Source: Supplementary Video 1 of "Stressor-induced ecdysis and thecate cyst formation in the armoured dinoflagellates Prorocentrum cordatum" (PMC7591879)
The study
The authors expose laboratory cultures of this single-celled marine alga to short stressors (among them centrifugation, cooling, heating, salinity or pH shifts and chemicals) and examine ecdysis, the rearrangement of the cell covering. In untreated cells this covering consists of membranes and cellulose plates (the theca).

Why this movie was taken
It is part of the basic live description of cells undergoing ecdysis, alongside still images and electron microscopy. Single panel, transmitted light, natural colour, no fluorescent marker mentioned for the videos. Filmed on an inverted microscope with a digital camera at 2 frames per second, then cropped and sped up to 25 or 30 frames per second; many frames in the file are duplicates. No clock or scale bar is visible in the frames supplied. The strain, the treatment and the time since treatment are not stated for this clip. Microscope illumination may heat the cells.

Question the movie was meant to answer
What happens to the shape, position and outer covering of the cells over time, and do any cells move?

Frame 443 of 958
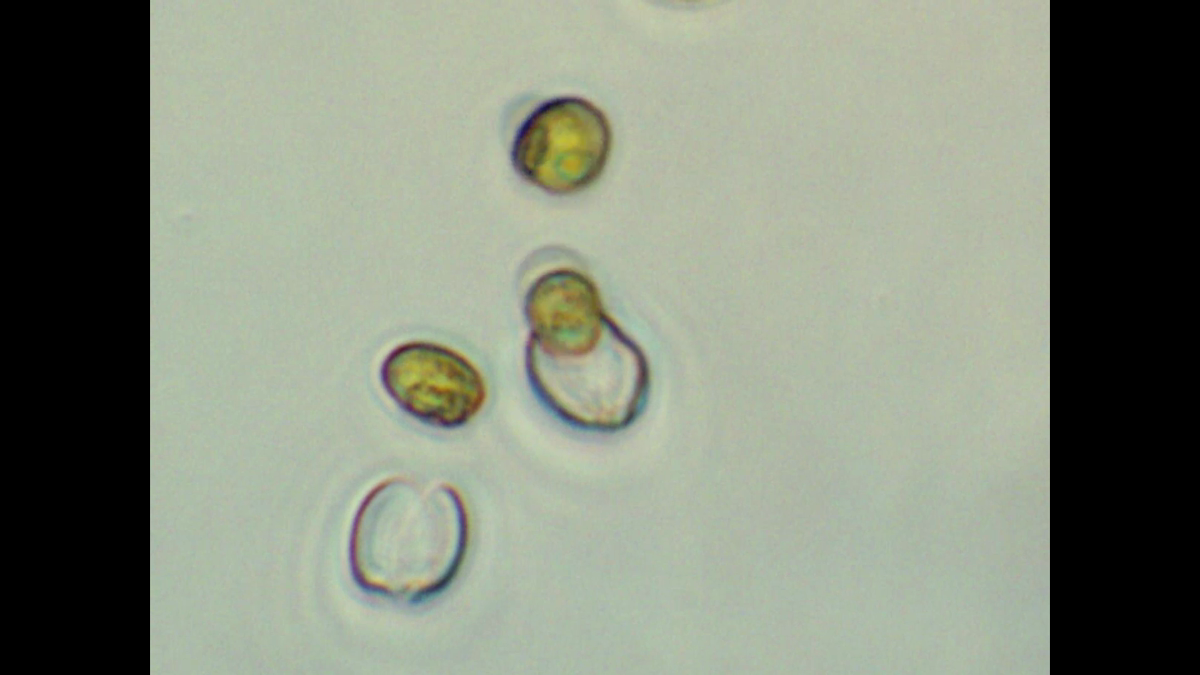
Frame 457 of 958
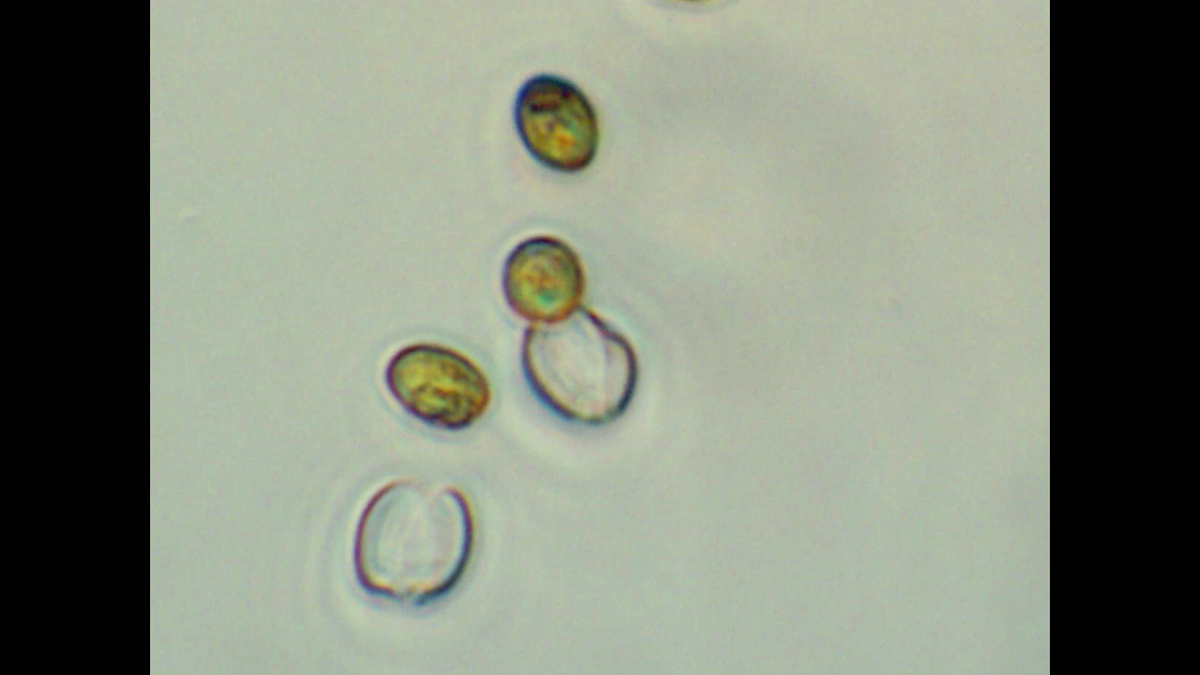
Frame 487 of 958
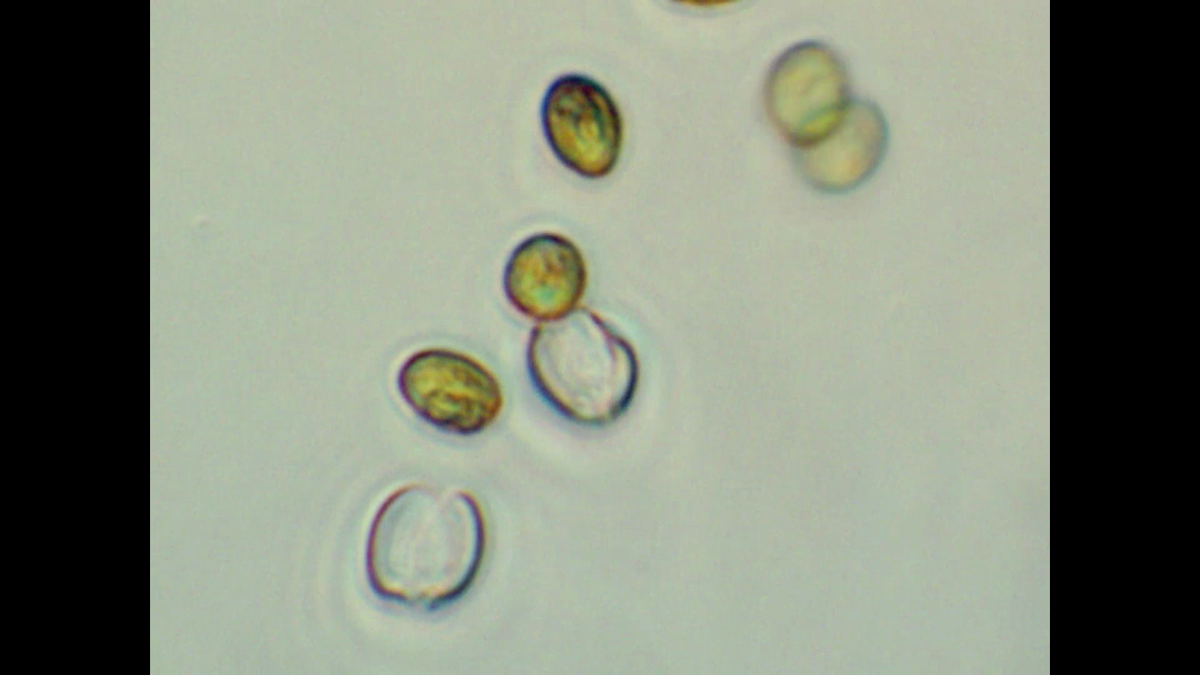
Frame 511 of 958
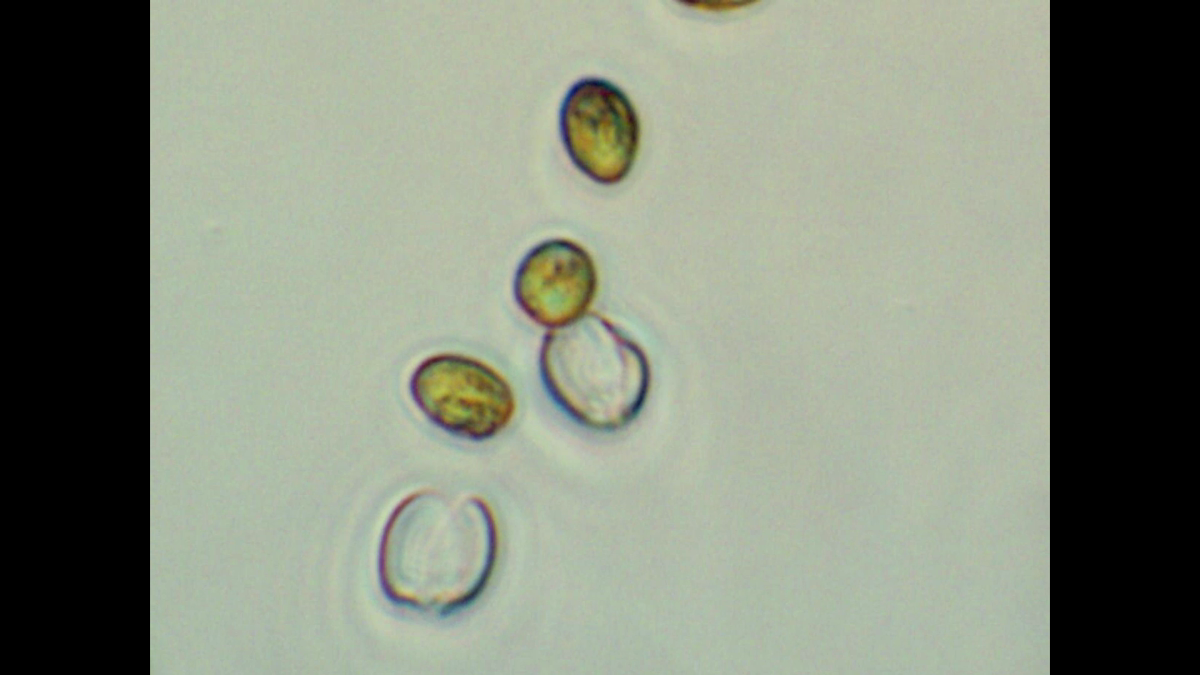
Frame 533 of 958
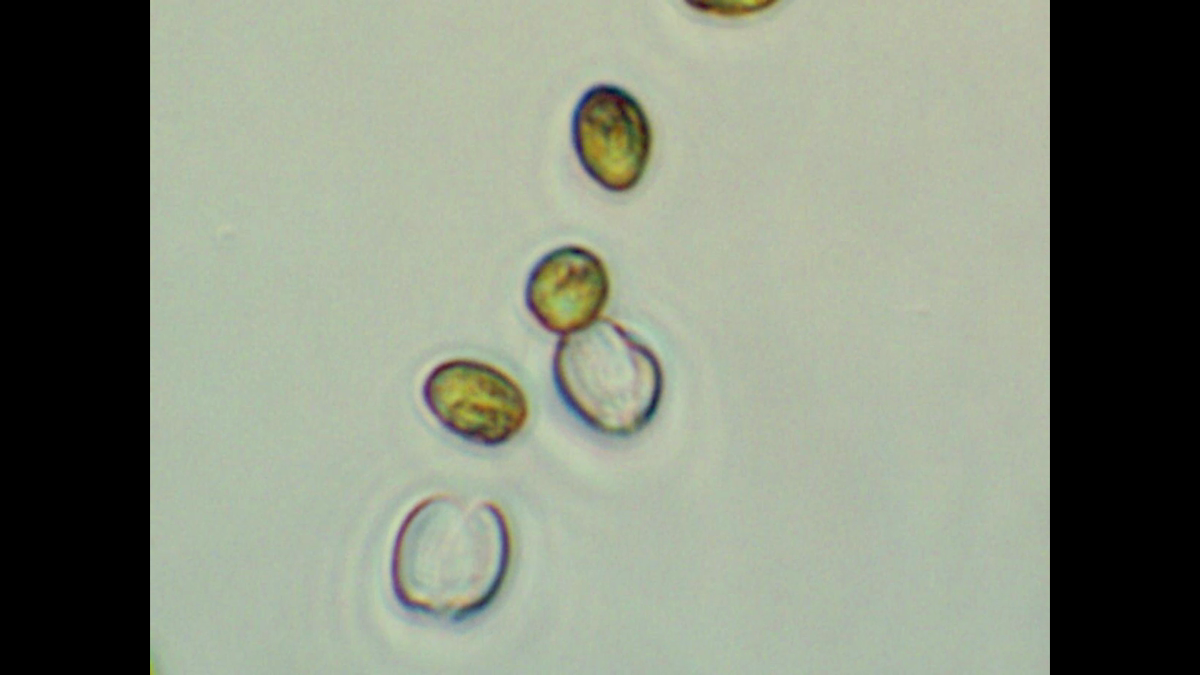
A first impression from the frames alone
Shed theca looks narrower and its mouth tighter than the cell once the cell has left. Frames: the theca is broad and U-shaped around the cell to 443, almond-shaped by 457, and has two close tips with a slit after 697. The mouth then appears narrower than the round cell that came through it undeformed. The notes explain this by tilt. Inference: the two valves may instead have been wedged apart and closed elastically after exit, like a hinged clam. This would explain a fast ejection and the prolonged contact at the lips. The other empty theca stays open, which counts against simple closure unless it is spread wider, damaged or seen from another side.

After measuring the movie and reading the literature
Old shell's two halves close as cell leaves
In the one escape filmed, the two walls of an alga's old shell, held about 8 degrees further apart while the cell sat in the mouth, swung together within about one recorded frame of the cell popping out; the shell then appears to tilt, which exaggerates the closure seen later.

First, the limits: this is one escape (1 of 1), no second movie tests it, force was not measured, and no complete 3D shell model with the true valve depth could be fitted.

Prorocentrum cordatum wears two cellulose valves. In Video 1 a cell sits in the mouth of its old theca for over 400 movie frames and then pops out. The first reader saw the empty theca become narrower and asked whether tilt or hinge-like closure was responsible.

The narrowing is real but is at least two events. While the cell is stuck, the two walls keep an angle 8.0-8.7 degrees wider than at frame 447. As the cell starts to move this falls to 6.9 (frame 441), and through the blended ejection frames it reaches zero at 447, about one recorded step. The walls turn about a point near the base. The empty theca next to it changes by no more than 0.6 degrees, so drift and focus are not the cause.

Could a turning rigid shell do this? I tested one whose width change varies linearly with height. With synthetic images the fit recovered a true 8-degree hinge and picked the true model in 3 of 3 cases. On the movie the hinge won in 7 of 7 frames, by a small margin (0.988-0.996 against 0.978-0.990). No inner valve edges have appeared at 447. Asymmetric rigid shapes are untested, and two earlier ellipsoid simulations failed their own controls.

After 447 inner edges appear and foreshortening fits slightly better than a hinge; wall angles become unstable. At 697 the field jumps and refocuses. The almond shape and final slit therefore probably owe much to turning, and no further closing is shown.

The cell does not pass undeformed as far as can be measured: about 94 by 78 pixels in the mouth, 88 by 84 at exit. Fig. 1a shows a waist, and Fig. 11j shows valves gaping from one joined end while a cell squeezes out. Wedging and elastic recoil are plausible but untested.

Against generality, the other theca here and the one in Video 2 stay open, and Fig. 11i shows valves apparently fully parted.

The source shows gaping as stills but no closing in the text and figures I examined. Searches of open titles and abstracts found no match.

Verdict: hinge closure during this ejection is the best reading, about 70%; whether it is elastic or helps expel the cell is undecided.

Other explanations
(a) Rigid shell turning in 3D throughout: about 22%. For: it appears turned after 447, and a rigid shell with an unusual or asymmetric depth could imitate much of the outline; in a crude ellipsoid simulation 20 of 735 length-conserving rigid turns mimicked the motion. That simulation and the one in a check failed their positive controls (true 8 deg read as median 5.2, and 3.6), so they neither support nor exclude it. Against: the symmetric versions lost in 7 of 7 frames with controls passing, and see checks. Asymmetric rigid shapes remain untested. (b) Cell overlap biasing the left wall: about 5%. The main bands lie below most of the cell, but wider bands gave 9.7-13.4 deg, so overlap does affect the size. (c) Cropping, focus or blending: unlikely for 437-447 since the neighbouring theca is unchanged; it does affect 695/697. (d) Tilt for the narrowing after 447: preferred, about 80%.

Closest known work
Nearest: PMC7591879 (source, opened in part). Same movie and species; theca shedding and, in Fig. 11 stills, gaping valves. Left as new: that in this one escape the valves swing back together as the cell exits. PMC4178496 (opened by keyword passages): P. minimum (= P. cordatum) ecdysis after centrifugation or DCB; some ecdysed cells remain connected to old thecae, like the prolonged contact here; no valve motion in those passages. PMC9959387 (opened by keyword passages): review of dinoflagellate coverings; plate hardness like soft wood; no hinge recoil in those passages. PMC9967221 (not opened, abstract only): Prorocentrum has two large plates. Searches 24, 25, 30, 31, 35, 36, 37: no match in titles and abstracts.

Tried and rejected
Wide wall bands: angles inflated by cell overlap. Convexity-defect neck before 443: ill-defined; after 815 it breaks down. Ellipsoid rigid-shell simulations: failed positive controls, given no weight; replaced by the image-based test in a check. Wall registration after 447: -2.7 and -3.5 deg at 453 and 465 (opposite to closing by sign), +4.1 and +6.4 at 487 and 533, -15.4 and -18.7 at 601 and 695, with right-wall correlations of 0.90-0.96; unstable as inner edges appear, so no further hinge closure is shown after 447. Video 2 fits under the cell: correlation as low as 0.48, including -5.5 deg at frame 305; rejected. A later fit there (frame 1673, -5.6 deg, 0.86-0.94) is affected by the cell touching the shell and was also not used.

